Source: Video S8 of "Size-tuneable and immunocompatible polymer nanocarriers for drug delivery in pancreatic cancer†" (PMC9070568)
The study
The authors make nanoparticles of polydopamine and Pluronic F127 (F127@PDA), load the 40 nm size with SN38, the active metabolite of the chemotherapy drug irinotecan, and test free and loaded drug on four human pancreatic cancer cell lines (AsPC-1, BxPC-3, MIA PaCa-2, PANC-1).

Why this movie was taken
Videos S7 and S8 accompany the comparison of free SN38 with SN38-loaded particles. Which of the two treatments, which dose (0.0001 to 1 µM tested) and which cell line are shown here is not stated. Cells were seeded at 2000 per well in 96-well plates and treated after 24 h. Single panel, label-free brightfield, 10× objective, IncuCyte S3 live-cell imager; no fluorescent marker. Images were taken every 3 h; the printed clock runs from 0d 0h 0m to 3d 0h 0m. Scale bar 400 µm; field 1.75 × 1.29 mm.

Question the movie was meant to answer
How do the number, area coverage and shape of the cells change, if at all, over three days of treatment?

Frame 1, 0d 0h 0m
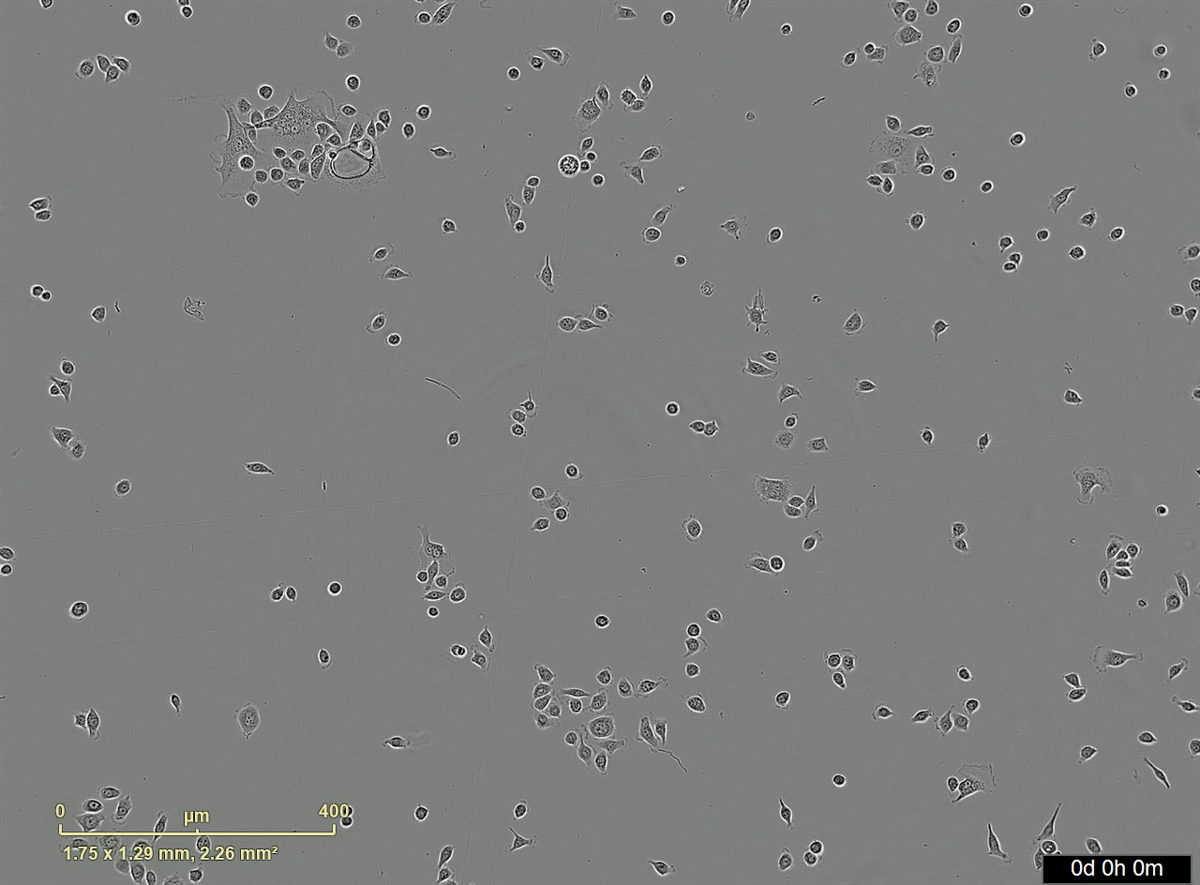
These are human pancreatic cancer cells, which normally attach, spread by pushing out actin-rich edges, crawl, and divide until they fill the dish. The drug being tested, SN38, traps topoisomerase I on nicked DNA. Replication forks that run into the trapped enzyme turn the nicks into double-strand breaks, so the damage depends largely on cells passing through S phase. In other cancer cells this leads to S/G2 arrest, often with cell enlargement, and to death hours to days later. Free SN38 can diffuse in, whereas particles are probably endocytosed and release it inside. The movie can therefore show whether division outpaces arrest and loss, but it cannot show DNA damage directly.

At clock zero, presumably close to dosing, the population is sparse and largely attached. Roughly two hundred cells sit singly or in small groups, leaving almost nine tenths of the surface free, so crowding should not limit growth yet. Many cells are compact, and others have tapered ends or ruffled lamellipodia, so adhesion and motility are working. A few very broad cells already stand out, possibly polyploid or simply well spread. One of them holds a clear, vacuole-like cavity about 65 µm across, and a foamy round cell nearby is packed with small bright vacuoles. Later giants and vacuoles therefore cannot all be credited to drug. Compact, bright-rimmed round cells could be weakly attached, mitotic or dying; one frame cannot separate these.

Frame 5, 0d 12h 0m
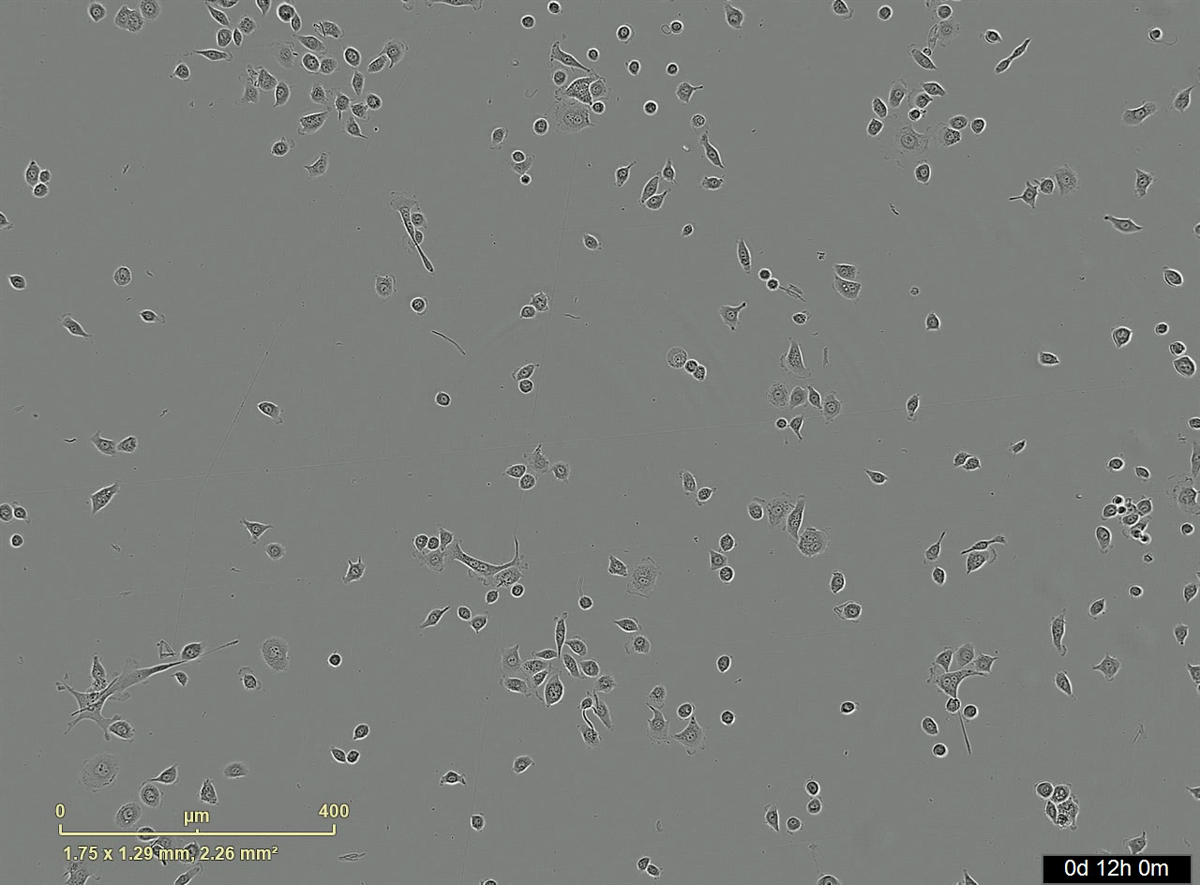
The population has neither expanded clearly nor collapsed over these first 12 h. Cell numbers stay near the starting couple of hundred, although a small field shift swaps some cells at the edges. That does not yet show arrest, since pancreatic cancer lines commonly need a day or more to double.

Adhesion and cytoskeletal remodelling continue. More cells lie flat with a visible nucleus and broad, thin cytoplasm, including several round, fried-egg-like ones. This could be ordinary spreading after plating or the start of arrest-related enlargement.

The very broad cells are the most dynamic. By 3 h the largest group had drawn out long arms ending in fan-like lamellipodia. By 6 h two spread fronts lay about 600 µm away, joined back toward the group by taut, hair-thin threads, as retraction fibres would be. By 9 h the giants had left the group, and a branched giant sat at lower left with a thread still trailing behind it. At least one giant has therefore probably crawled several hundred micrometres within 9 h, though sampling every 3 h cannot say which. One cluster near the right edge contains small, bright-rimmed round bodies, possibly apoptotic fragments. Widespread death is not visible, as expected if SN38 damage must accumulate through S phase.

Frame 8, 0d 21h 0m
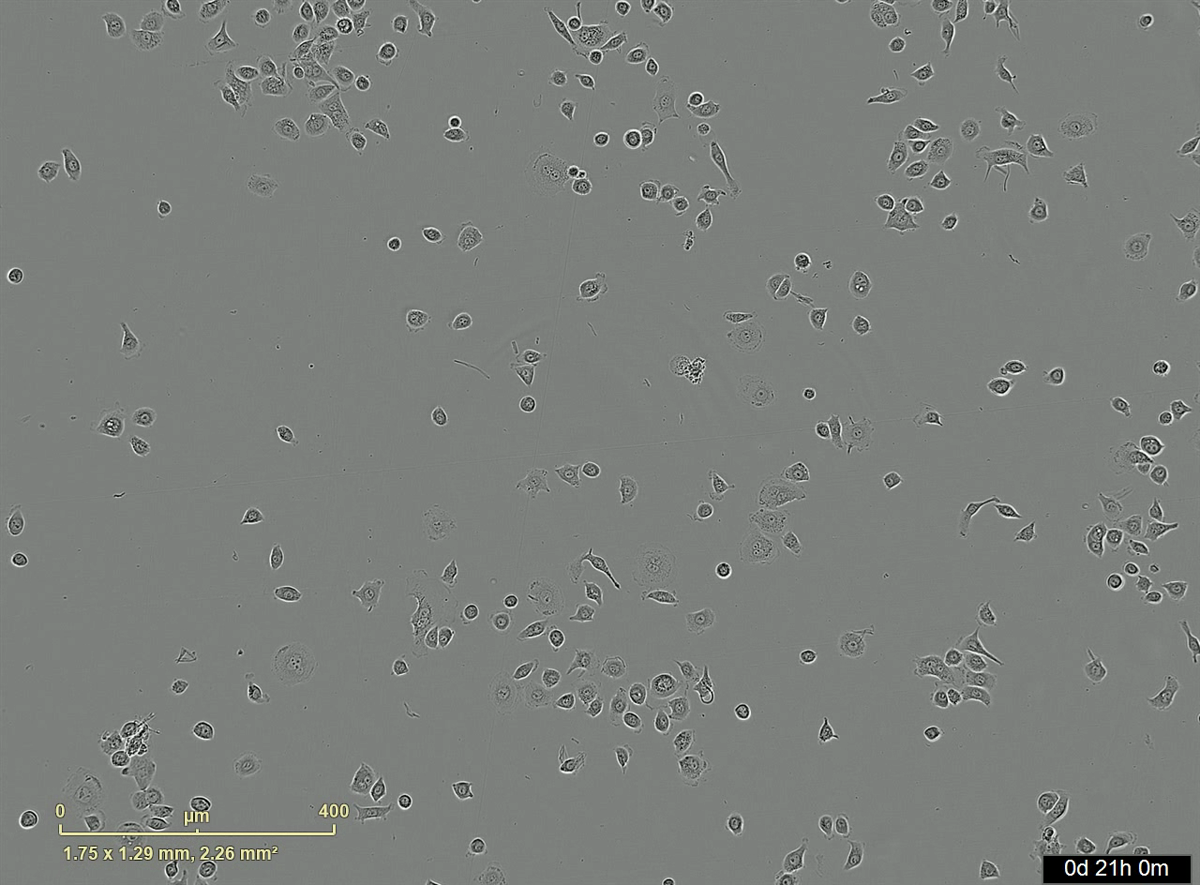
The population is now losing occasional cells to death while the survivors flatten, and neither process dominates. In the centre, two compact cells beside a broad round one have given way to a knot of blebs, while the round cell probably persists. This looks like apoptosis, in which caspase-activated contraction breaks up the cell surface. Sporadic deaths also occur without drug.

The branched giant near the lower left drew in its arms over several hours and by 18 h lay stretched among its neighbours. By 21 h a crumpled, beaded mass stands where a small cell had been beside it. The mass is probably a dead or dying small cell, and the giant has more likely retracted among its neighbours than died, although overlap makes it hard to follow.

More cells have broad, thin cytoplasm around a clear nucleus. That fits S/G2 arrest with continued growth, but ordinary spreading would look similar. Some clusters seem fuller, so limited division may continue, but migration and the field shift prevent a firm count.

The right-edge cluster has opened into mostly flat, nucleated cells, so my earlier reading of its round bodies as possible apoptotic fragments is weakened; many were probably rounded living cells.

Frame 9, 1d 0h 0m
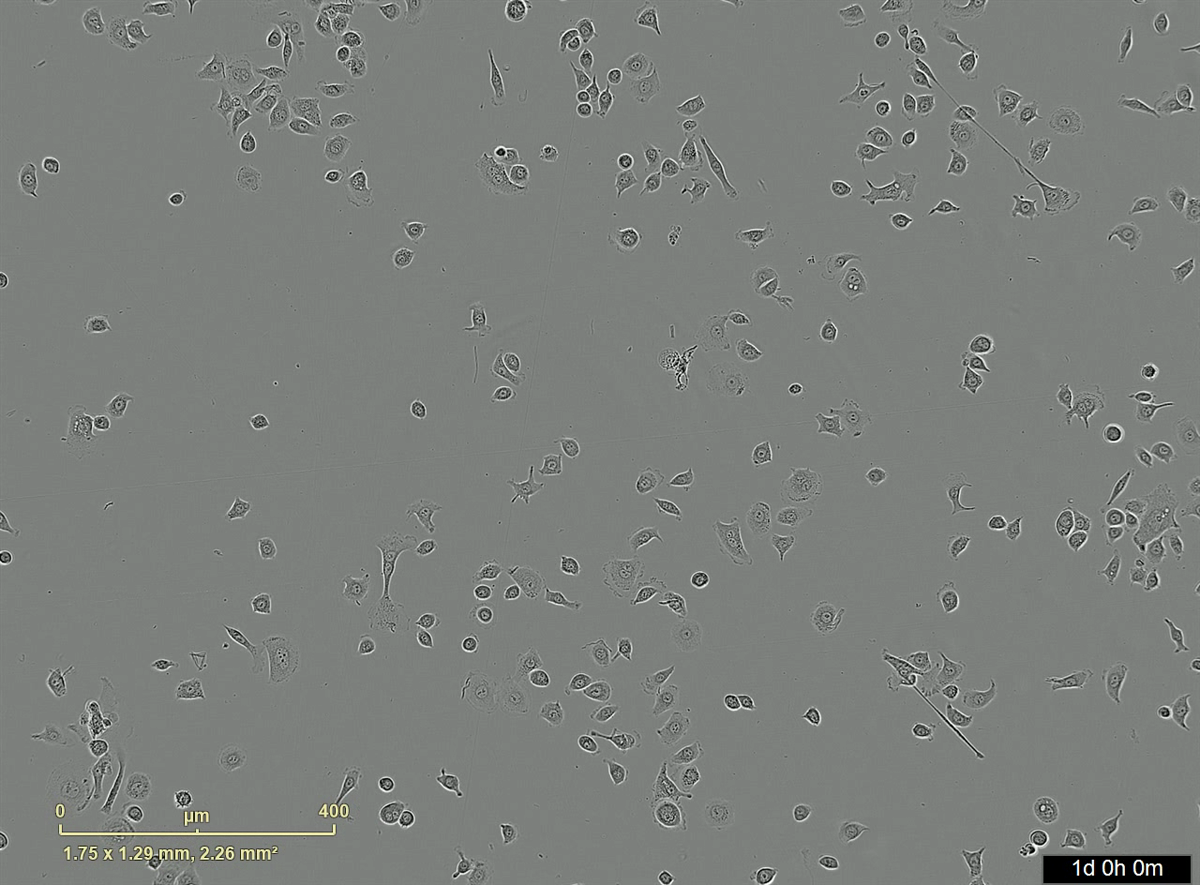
Motility is the clearest activity over these 3 h, and division is not yet clearly shown. A lone compact cell below the centre has become a touching pair, but each member is about as large as the original cell and another compact cell that lay about 120 µm away has vanished. A neighbour crawling in is therefore likelier than a mitosis. One bright-rimmed round cell near the right-edge cluster may be entering mitosis. Total numbers have not jumped, so any division is sparse or partly offset by loss.

The large cells are strongly polarised. At upper right, a cell with a fan-like front is joined to a process nearly 300 µm long, probably a tail whose rear adhesions released too slowly. Another near the lower left of centre has stretched into two broad ends with a narrow waist. A giant now sits among the right-edge cells, most likely an arrival, since drug-induced growth could hardly be this fast.

The central blebbed cell has broken into scattered, beaded remnants, supporting death. The lower-left mass now has thin, spread cytoplasm around it, which adds to the case that the giant there is alive.

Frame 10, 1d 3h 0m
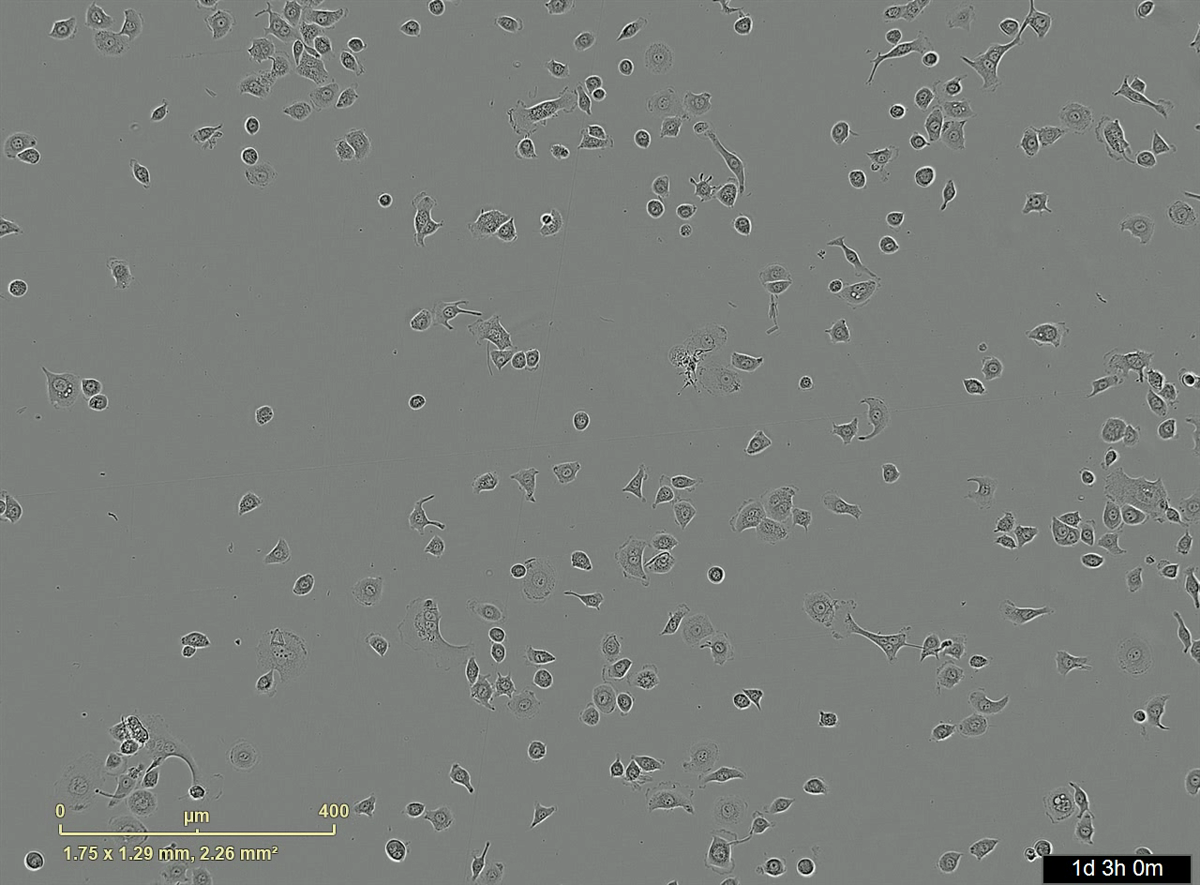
The population is still rearranging rather than clearly growing. The large cells have rapidly remodelled their adhesions. The cell trailing the straight tail in the lower-right group has apparently reached away from its neighbours with a broad front, leaving a much shorter tail. The nearly 300 µm process at upper right is gone, which fits rear adhesions releasing and myosin drawing the tail in. Such traction needs intact energy supply and actomyosin, so any DNA damage has not yet disabled these cells.

The suspected mitotic cell near the right-edge cluster has been replaced by a broad flat cell touching a smaller one. Division is possible, but so are respreading and a neighbour's arrival. A nearby pair has become a trio as a lone cell beside it vanished, so migration is likelier there.

At lower left, a large, thin, arc-edged cell, apparently with more than one nucleus, now spreads beside the crumpled mass. The giant has therefore most likely survived, and the mass is probably a separate dead cell. The central remnants persist, with no wave of death.

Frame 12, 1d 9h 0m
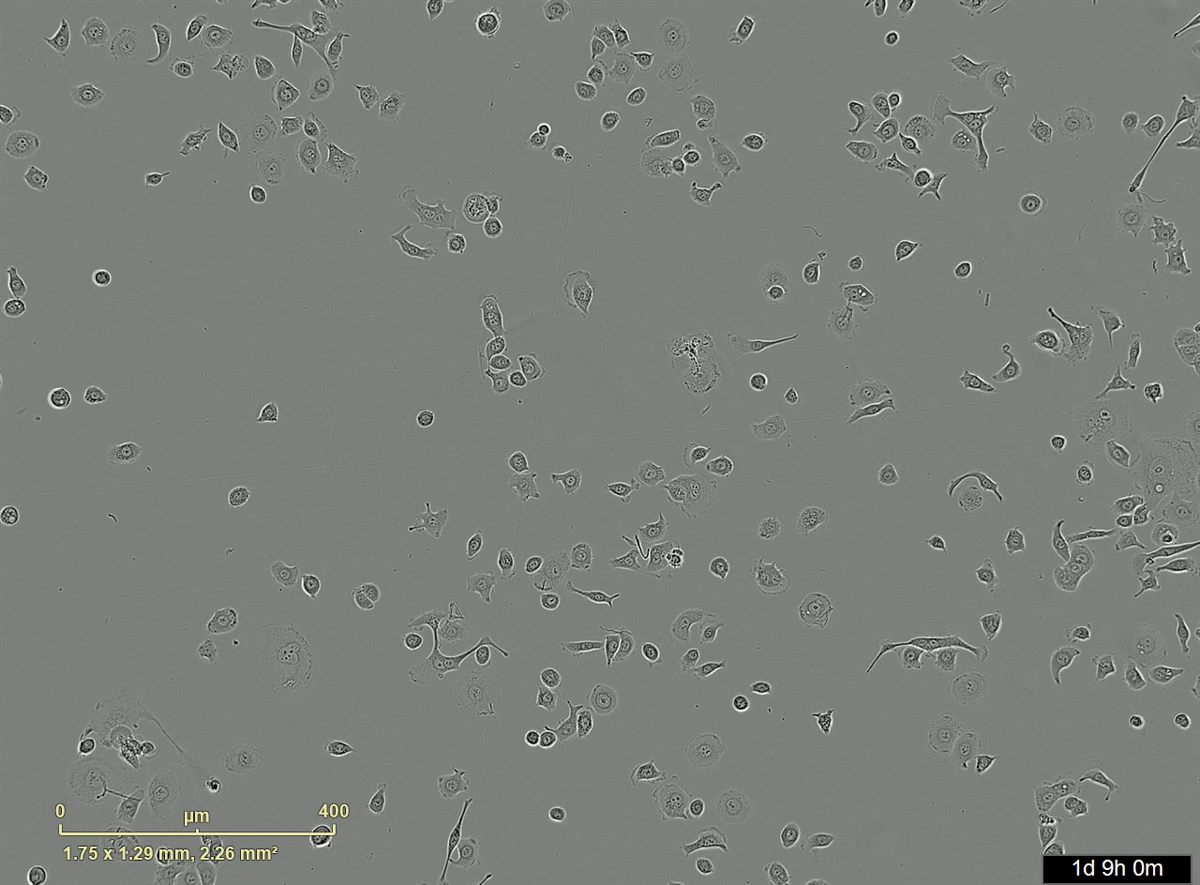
The population is putting more of its activity into spreading than dividing, but one division is visible. A flat, single-nucleus cell just right of the broad round one above the lower-left cluster has rounded up and now shows a straight cleft between two equal halves, as at the end of cytokinesis. Numbers stay near two hundred, and no wave of cell death follows. Some cells broaden almost in place: the isolated round cell above the lower-left cluster has a wider, thinner skirt, now roughly 100 µm in its longest dimension, and the right-edge giant has flattened into a thin sheet with a visible nucleus. This fits S/G2 arrest with continued growth, but cells can gain area within hours simply by thinning, and no untreated control is shown.

Other cells remain strongly contractile and motile. The formerly tailed cell in the lower-right group first became three-armed, then stretched into a bar draped over two neighbours, so its actomyosin and adhesions still turn over quickly.

The central remnants have shrunk, and some now overlie a broad, granular cell. That neighbour may be engulfing them, although detachment would also reduce them. A compact, beaded cell below the centre may be another sporadic death.

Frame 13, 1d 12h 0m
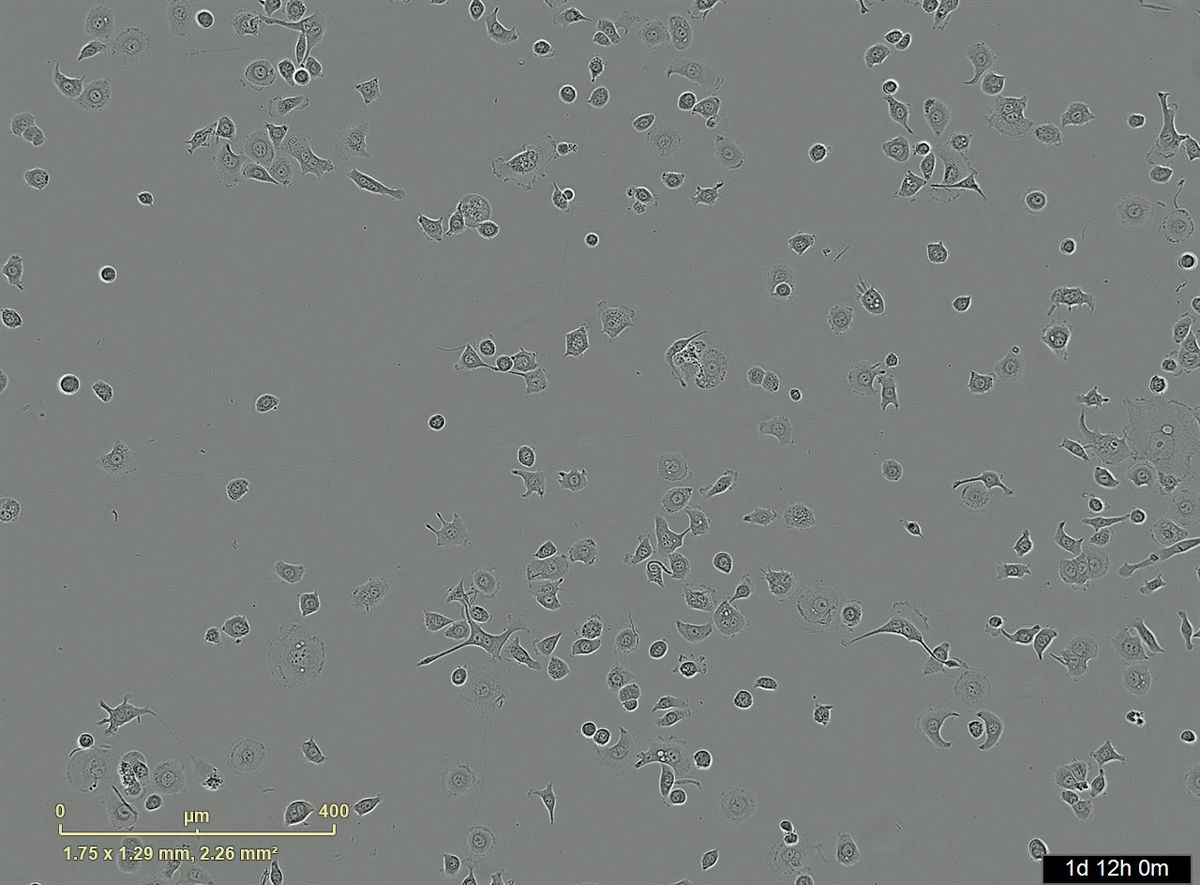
The population is still remodelling rather than clearly growing or dying, and its divisions now have two different outcomes. Right of the central remnants, a bright-rimmed round cell has become a touching, similar-sized pair, while the elongated cell that lay just above has crawled onto the remnants; a true division is therefore likely. In contrast, the cleft pair above the lower-left cluster has flattened into one outline with two nuclei side by side. Cytokinesis there has probably failed or reversed, although two closely apposed daughters would look similar.

Some large cells show that spread area is reversible. At lower left, the large arc-edged cell has apparently drawn into a compact, spiky star beside the crumpled mass, while the upper-right tailed cell has shortened its process and regained a fan-like front. Both changes fit actomyosin contraction and adhesion turnover, so cell area alone is a weak readout of arrest. The right-edge giant, by contrast, has stayed thin and broad, and the isolated round cell above the lower-left cluster remains wide, as expected if some cells are lastingly enlarged.

The remnants now lie inside a thin curved margin beside a nucleated cell. Engulfment remains plausible, but overlapping cells would look similar.

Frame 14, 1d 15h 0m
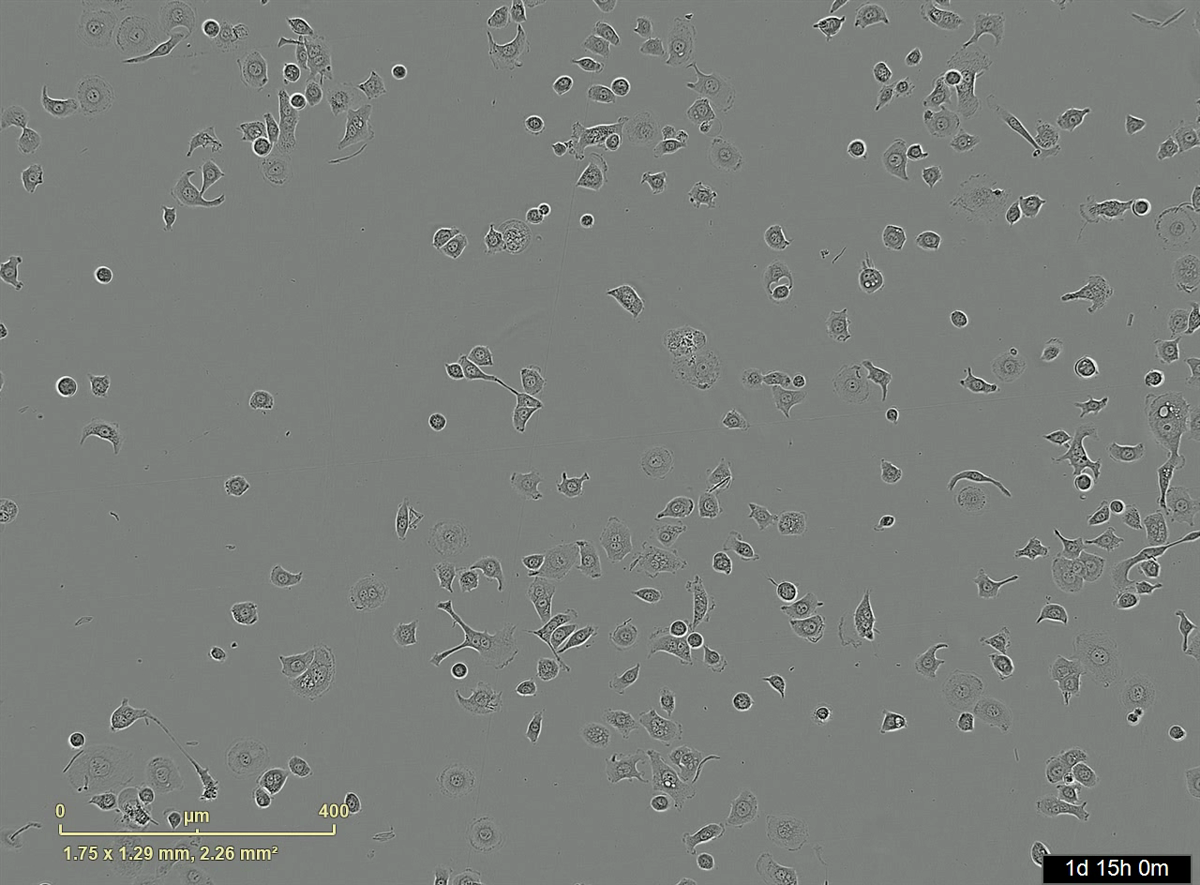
Two of the cells I took as lastingly enlarged have contracted, so that reading is weakened. The right-edge giant has drawn its thin sheet into a much narrower, pear-shaped body with a stout extension below, probably polarising as actomyosin pulls in its edges; the extension could partly be another cell. The broad round cell above the lower-left cluster also covers less area and now has a compact neighbour, probably an arrival.

Clear, bright vacuoles stand out beside the giant's nucleus and in a rounded cell still held by fine fibres. They could reflect fluid uptake, engulfed material or stress, and are not specific to SN38 damage.

The central remnants now lie within a rounded, granular outline beside the nucleated cell, strengthening the case for engulfment. The nearby presumed daughter pair persists, but has become a group of four as two neighbours moved in. Overall numbers change little, with neither sustained expansion nor widespread death.

